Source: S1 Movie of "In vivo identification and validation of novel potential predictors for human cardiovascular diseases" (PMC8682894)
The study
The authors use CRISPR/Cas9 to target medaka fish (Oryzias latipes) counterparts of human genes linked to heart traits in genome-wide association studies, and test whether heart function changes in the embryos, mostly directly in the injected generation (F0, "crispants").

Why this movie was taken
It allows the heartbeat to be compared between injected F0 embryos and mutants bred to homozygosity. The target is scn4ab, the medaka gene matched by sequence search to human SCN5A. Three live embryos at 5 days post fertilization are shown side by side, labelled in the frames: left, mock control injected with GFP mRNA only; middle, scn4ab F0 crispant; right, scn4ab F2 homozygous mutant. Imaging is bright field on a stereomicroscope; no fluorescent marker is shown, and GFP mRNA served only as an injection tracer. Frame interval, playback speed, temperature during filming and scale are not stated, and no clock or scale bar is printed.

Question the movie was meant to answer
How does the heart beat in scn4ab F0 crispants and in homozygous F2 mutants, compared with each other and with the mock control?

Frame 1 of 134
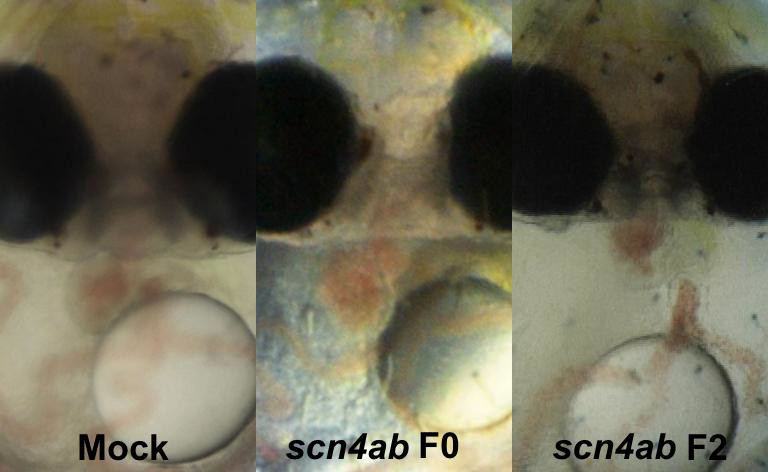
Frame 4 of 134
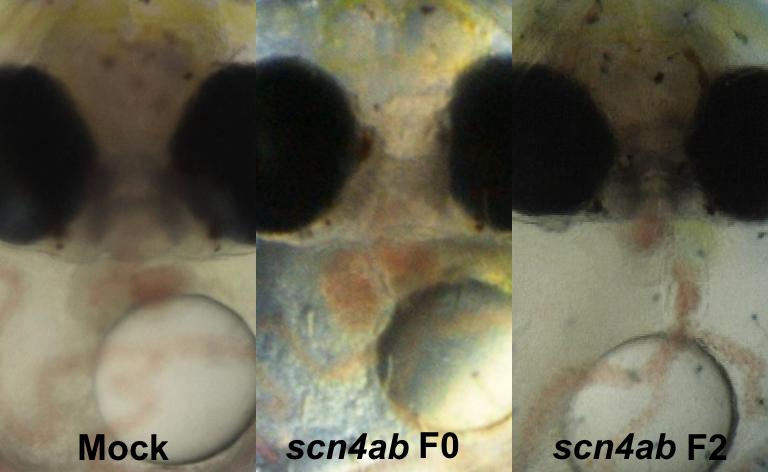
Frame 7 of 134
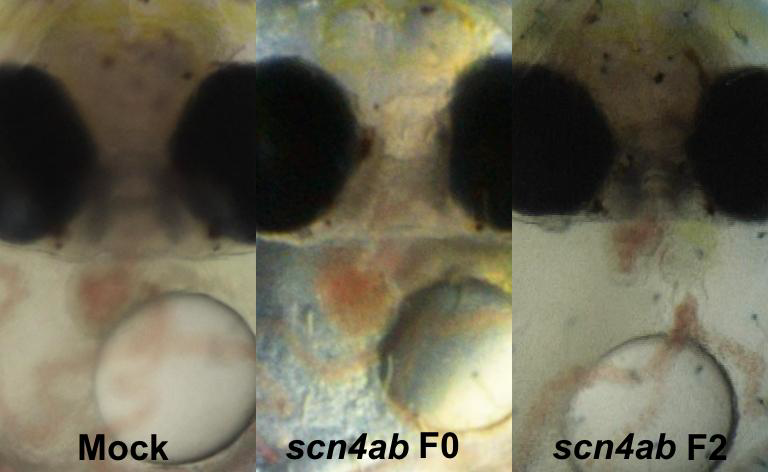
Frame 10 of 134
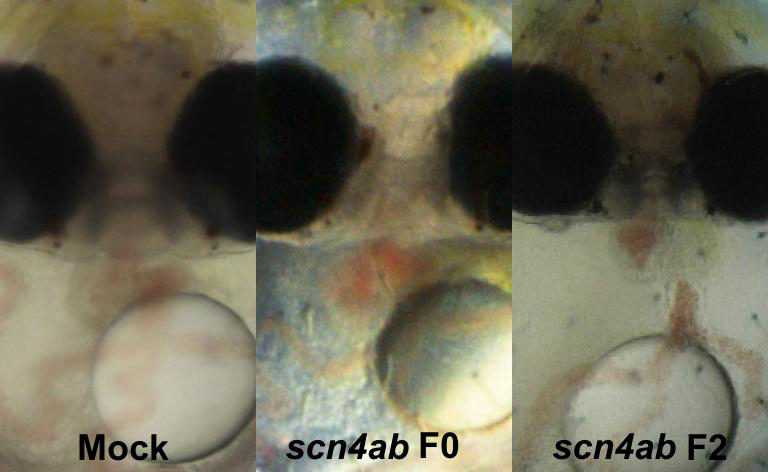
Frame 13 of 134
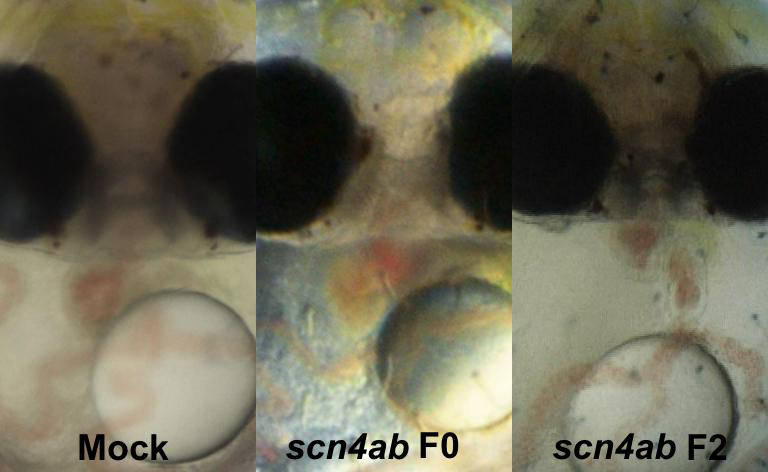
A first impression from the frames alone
Fixed 2:1 atrium-to-ventricle pattern in both the crispant and the homozygote. Frames: the mock ventricle answers each atrial emptying, about every 6.6 frames. The F0 and F2 ventricles take two loads and eject once, about every 13.2 and 17.2 frames, and the F0 kymograph repeats ten times without an irregular cycle. Knowledge: a stable 2:1 ratio occurs when alternate impulses fail to conduct or meet refractory ventricle. Inference: scn4ab, whose zebrafish counterpart is studied mainly in skeletal muscle, supports atrioventricular excitation in medaka. It is striking that a probably mosaic F0 heart shows a pattern as strict as the homozygote's, with no visible 3:1, 1:1 or gradually lengthening cycles. This suggests a whole-organ threshold rather than graded loss.

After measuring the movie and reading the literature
Mutant fish hearts skip every second beat
In the two medaka embryos shown with a disrupted sodium-channel gene, the ventricle pumps once for every two atrial beats throughout the clip, as the authors themselves report, but a third embryo in their second movie skips far more beats, so the pattern is not all-or-none.

What cannot be tested here comes first: there is no voltage, calcium, pacing or rescue data, so the movie shows a mechanical ratio, not its mechanism.

The ratio is real. In the one control embryo each ventricular interval contains one atrial event (19 of 19). In the injected scn4ab embryo all 9 intervals contain two, and in the homozygous mutant all 6 do. Shifting the measured regions leaves the mock and F0 counts unchanged. The F2 count holds for three of four counting windows; the fourth cuts at the atrial event and scatters. The homozygote shows the mechanics best: one atrial load partly fills the emptied ventricle, a second tops it up, then it ejects. No frame is repeated.

It is not a new finding. The paper calls S1 Movie 'consistent 2:1 atrial to ventricular contraction', its legend names 2:1 block for F0 and F2, and it says the two do not differ. Fig 4C plots the halving in individual crispants at two temperatures.

The added inference, a whole-organ threshold instead of graded loss, is not supported. The authors grade the phenotype from occasional skipping through 2:1 to 3:1 or more. In the only other movie, an older crispant makes two ejections during about twenty atrial cycles, four cycles apart, with about eight silent cycles on each side. Two embryos selected to illustrate 'moderate' block cannot show a threshold. A strongly affected F0 heart is also expected: the same editing system gave complete GFP loss in 8 of 8 hearts, although editing of this heart was not shown.

That scn4ab disruption causes the skipping is well supported by the authors' reports of F2 agreement, >90% penetrance, unaffected mock siblings and pigment-gene controls. How it does so is open; a referee made the same point and the authors agreed to adjust the wording. Potassium-channel editing in medaka gives the same 2:1 pattern, and zebrafish with prolonged action potentials skip every other beat, so a refractory ventricle is possible. My timing check gave it little help: the unanswered F0 beat comes about two frames after the ventricular minimum, as answered mock beats do; only the F2 beat coincides with the minimum. Frame rates are unstated, so the slower F2 rhythm and emptying times cannot be compared between panels.

The verdict is a clean observation that the authors already described and plotted, with an overreaching threshold claim attached.

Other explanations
1) Ventricular refractoriness (long repolarisation, as in kcnh2/kcnh6a loss) as main mechanism: about 20%. For: 2:1 skipping is the standard fish sign of long ventricular action potentials; in F2 the unanswered atrial beat falls 0-1 frame from the ventricular minimum (6 intervals). Against: in F0 the unanswered beat comes about 2 frames after the minimum (9 intervals), while mock beats that ARE answered come at about the same delay (mostly 2-3 frames), and F0 maximum-to-minimum time is 4.6-4.7 against 4.2-4.3 frames in mock. So F0 mechanics show no clearly longer systole. Fig 4C keeps 2:1 when cooling slows the atrium, though cooling also lengthens refractoriness. 2) Electrical capture without visible contraction (mechanical alternans): about 7%; F2 fills without ejecting and the F0 trace is flat on the unanswered beat, but voltage was not recorded. 3) Off-target edit of this single guide: about 5%. 4) Filming conditions alone: about 3%; mock siblings score 1:1 at both temperatures. 5) Video loop or duplication: <1%. Rivals 1 and 2 are mechanisms that may coexist with the main explanation, so figures are not a partition.

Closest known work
Nearest: PMC8682894, the source itself (opened): identical finding in the same movie. Nothing substantive is left as new; beat-by-beat timing is only added measurement. PMC10110497 (opened, passages): medaka kcnh6a base-edited F0 embryos with 2:1 AV block in a kymograph; same organism, F0 approach and ratio, but a potassium channel. PMC9033269 (opened, passages): medaka kcnh6a editants with reduced or lost ventricular contraction. PMC5090966 (opened, passages): zebrafish lacking miR-19b plus terfenadine, ventricle skips every other beat, linked to long action potentials. PMC3504466 (opened, passages): review; zebrafish scn5Laa/scn5Lab knockdown, and sodium channel blockers giving later conduction abnormalities. PMC12021243 (opened, passages): zebrafish scn4aa/scn4ab double knockouts move normally; passages matching heart/cardiac/scn5 gave only introductory text, no cardiac phenotype. Zebrafish scn5a mutants cited by the source (its ref 63) were not opened.

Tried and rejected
Refractoriness signature: I first read the unanswered beat at end-systole as shared by both mutants and telling. Against the mock it is not: F0 and mock beats come at about the same delay after the ventricular minimum; only F2 differs. Longer ventricular emptying in mutants: a folded 90-10% fall gave 2.5, 4.1 and 4.6 frames (mock, F0, F2), but maximum-to-minimum time is nearly equal in mock and F0 (4.2-4.3 and 4.6-4.7) and 6.7-6.8 in F2, whose frame rate may differ; not trusted. F2 counts fail with one window offset that cuts at the atrial event (1-3 per interval) and hold with three others. F0 atrial region partly contaminated by ventricle (2P share 0.01-0.31). Looped or duplicated frames: none. Wenckebach lengthening in F0: absent. Alternating atrial intervals: odd/even difference 0.25 (F0) and 0.37 frame (F2), below sampling. S2 panels carry unequal repeated frames (120/313 mock, 209/313 F0), so panel speeds are not comparable there; my first S2 regions missed the atrium, located later by a power map.

